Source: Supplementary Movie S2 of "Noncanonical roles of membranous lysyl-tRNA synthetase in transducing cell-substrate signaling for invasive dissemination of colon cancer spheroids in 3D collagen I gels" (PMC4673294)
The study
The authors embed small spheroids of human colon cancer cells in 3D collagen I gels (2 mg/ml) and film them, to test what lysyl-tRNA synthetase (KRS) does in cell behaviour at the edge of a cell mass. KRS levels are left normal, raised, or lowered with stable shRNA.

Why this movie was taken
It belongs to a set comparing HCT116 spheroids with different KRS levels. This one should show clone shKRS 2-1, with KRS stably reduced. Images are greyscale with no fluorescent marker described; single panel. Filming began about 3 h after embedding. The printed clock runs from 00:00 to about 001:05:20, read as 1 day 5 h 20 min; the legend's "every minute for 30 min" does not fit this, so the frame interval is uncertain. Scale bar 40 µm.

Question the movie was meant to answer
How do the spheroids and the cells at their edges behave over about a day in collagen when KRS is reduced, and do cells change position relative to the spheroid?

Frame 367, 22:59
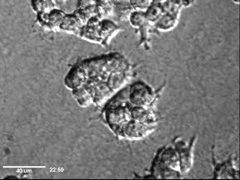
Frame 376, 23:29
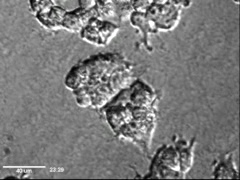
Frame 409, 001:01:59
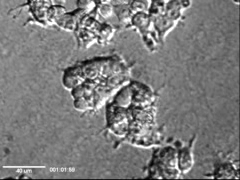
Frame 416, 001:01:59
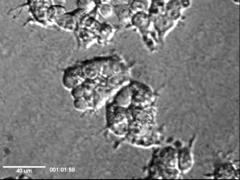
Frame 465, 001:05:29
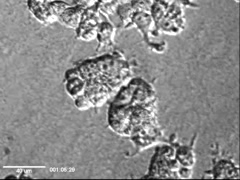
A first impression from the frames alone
A protrusion is lost and rebuilt along nearly the same path, then ends as an arched sheet between two holds. The frames show a tapered wedge toward the lower neighbour at 21:29, gone at 21:59 and rebuilt at 23:29-23:59. At 00:29 on day 2 the protrusion swings to a second tip position. A hooked tip lies close to that second position again from about 02:59 to 05:29, and by 04:59 a free, inward-curved edge runs from it to the lower neighbour. Reuse of two sites suggests that the gel or the edge cell keeps a record of earlier pulls. Cells are known to align and permanently deform collagen I, so aligned fibre tracks are a plausible cause. A persistently polarised edge cell would look similar. This is the best candidate here for mechanical memory, and the last bridge may be more durable than earlier contacts.

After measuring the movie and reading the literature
Probing cell edge shows no proven site memory
In one KRS-knockdown colon cancer cluster, one corner reached three times in nearly the same direction, then in scattered directions, and finally held one spot for 2.5 hours; this is no evidence that the gel remembers where it was pulled, because fixed corner geometry would look the same.

No test available here can show a mechanical memory: fibres are not resolved, nothing was cut, and single cells are not labelled. The one decisive test that could be run, whether tips cluster, came out against general site reuse.

The movie shows spheroids of HCT116 clone shKRS 2-1 in collagen; Fig. 1A scores this clone 0/13 for dissemination. The file holds about 60 images, 30 minutes apart. The finding concerns one flank of one spheroid over 17 images.

The described events are mostly there. A wedge points to the lower neighbour at 21:29, is gone at 21:59 and is back at 23:29 within 1-2 pixels. The first reader missed a faint extension at 22:29. These three lie within 5 px of one another, closer than uniform angles predict (P = 0.004, grouping chosen afterwards). That is the best evidence for reuse, and I did not report it at first. A corner that always faces the nearest neighbour, or one polarised cell, predicts it equally well.

After that the tips scatter. Across nine clear tips the spacing is slightly wider than chance (P for clustering 0.85-0.95), and dropping or adding doubtful tips leaves it at 0.78-0.86. The test would find strict two-site reuse 98% of the time but half-reuse only 32%. The hook's supposed return to the 00:29 site means little: a random tip lands that close to some earlier tip 77% of the time.

Gel patches show no local shift beyond about 0.5 px where matching works, and no lasting texture axis; beside the tips nothing can be measured.

The ending is clear. The hooked tip stays within 1.4 px in 6 of 6 images, 2.5 hours, and from 04:30 the edge running to the neighbour bows toward the spheroid by about 4 px in 3 of 3 images. Grip and tension are inferred, not shown.

Activity outside this flank appears in 16 of 17 images from 21:29 and 14 of 43 earlier, mostly at the start, so the flank was quieter before, not silent.

No counterpart was seen in 0 of 5 other movies, a weak test. Figs. 1, 4A, 5C-E and the supplement passages do not report it. Extend-and-retract protrusions from cancer spheroids are published (PMC10605924). What remains is one ordinary instance in one knockdown spheroid; partial gel memory keeps about 8%.

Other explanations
1. Gel memory (aligned or plastically deformed collagen). For: 3 of 3 early extensions within 5 px (P = 0.004, post hoc); collagen plasticity is established (PMC6472805). Against: no clustering over 9 tips, the later "return" expected by chance in 77%, no texture axis or residual shift where measurable. Partial memory is not excluded. About 8%.
2. Fixed corner geometry or a persistently polarised edge cell. For: same corner faces the nearest neighbour and predicts the early alignment without memory. Against: wide direction changes from 23:59. Part of the best explanation; not separable from memory for the early three.
3. Neighbour-made process or overlap at different depth. For: the neighbour has its own filaments (20-21.5 h); the 02:29 tip may be one. Against: wedges and hook are continuous with the upper spheroid in projection. About 10% for the bridge being only an overlap.
4. Artefact. Repeated frames are real and shrink the sample, but drift of 1.5 px or less cannot make the wedges. Under 2%.

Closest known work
Nearest, PMC10605924 (opened in passages): cancer spheroids in collagen extend and retract protrusions at about 25 µm/h, followed by new ones, and pull collagen inward. Same: cycling protrusions at a spheroid edge. Differs: other cells, basement-membrane coat, collagen imaged, no site-reuse test in passages read. Left as new: only this instance in a KRS-knockdown HCT116 spheroid, ending in one held tip.
PMC4589685 (opened): protrusion direction persists in 1 mg/ml collagen and is more isotropic at 2-2.5 mg/ml; single cells.
PMC6472805 (opened): cell forces deform collagen irreversibly within hours; reuse of a protrusion site not tested in passages read.
PMC8257581 (opened): MDCK cells return along their own footprints; whole-cell paths on micropatterned 1D/2D surfaces.
PMC10482382 (opened): concave epithelial edges form contractile actin cables; 2D.

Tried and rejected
Automatic outline and reach segmentation failed and was not used. Image matching beside the tips was rejected for low correlation. The first edge-curvature fit (brightest pixel per column) jumped between structures and covered too short a span; ridge following replaced it. Movie jump threshold 3 undersampled s004 and s005; 0.8 recovered about 60 images each. In S1 a detached cell trailing a process was judged different. Tips were read by one unblinded observer; random angles ignore corner geometry, so the small early P values do not favour memory.

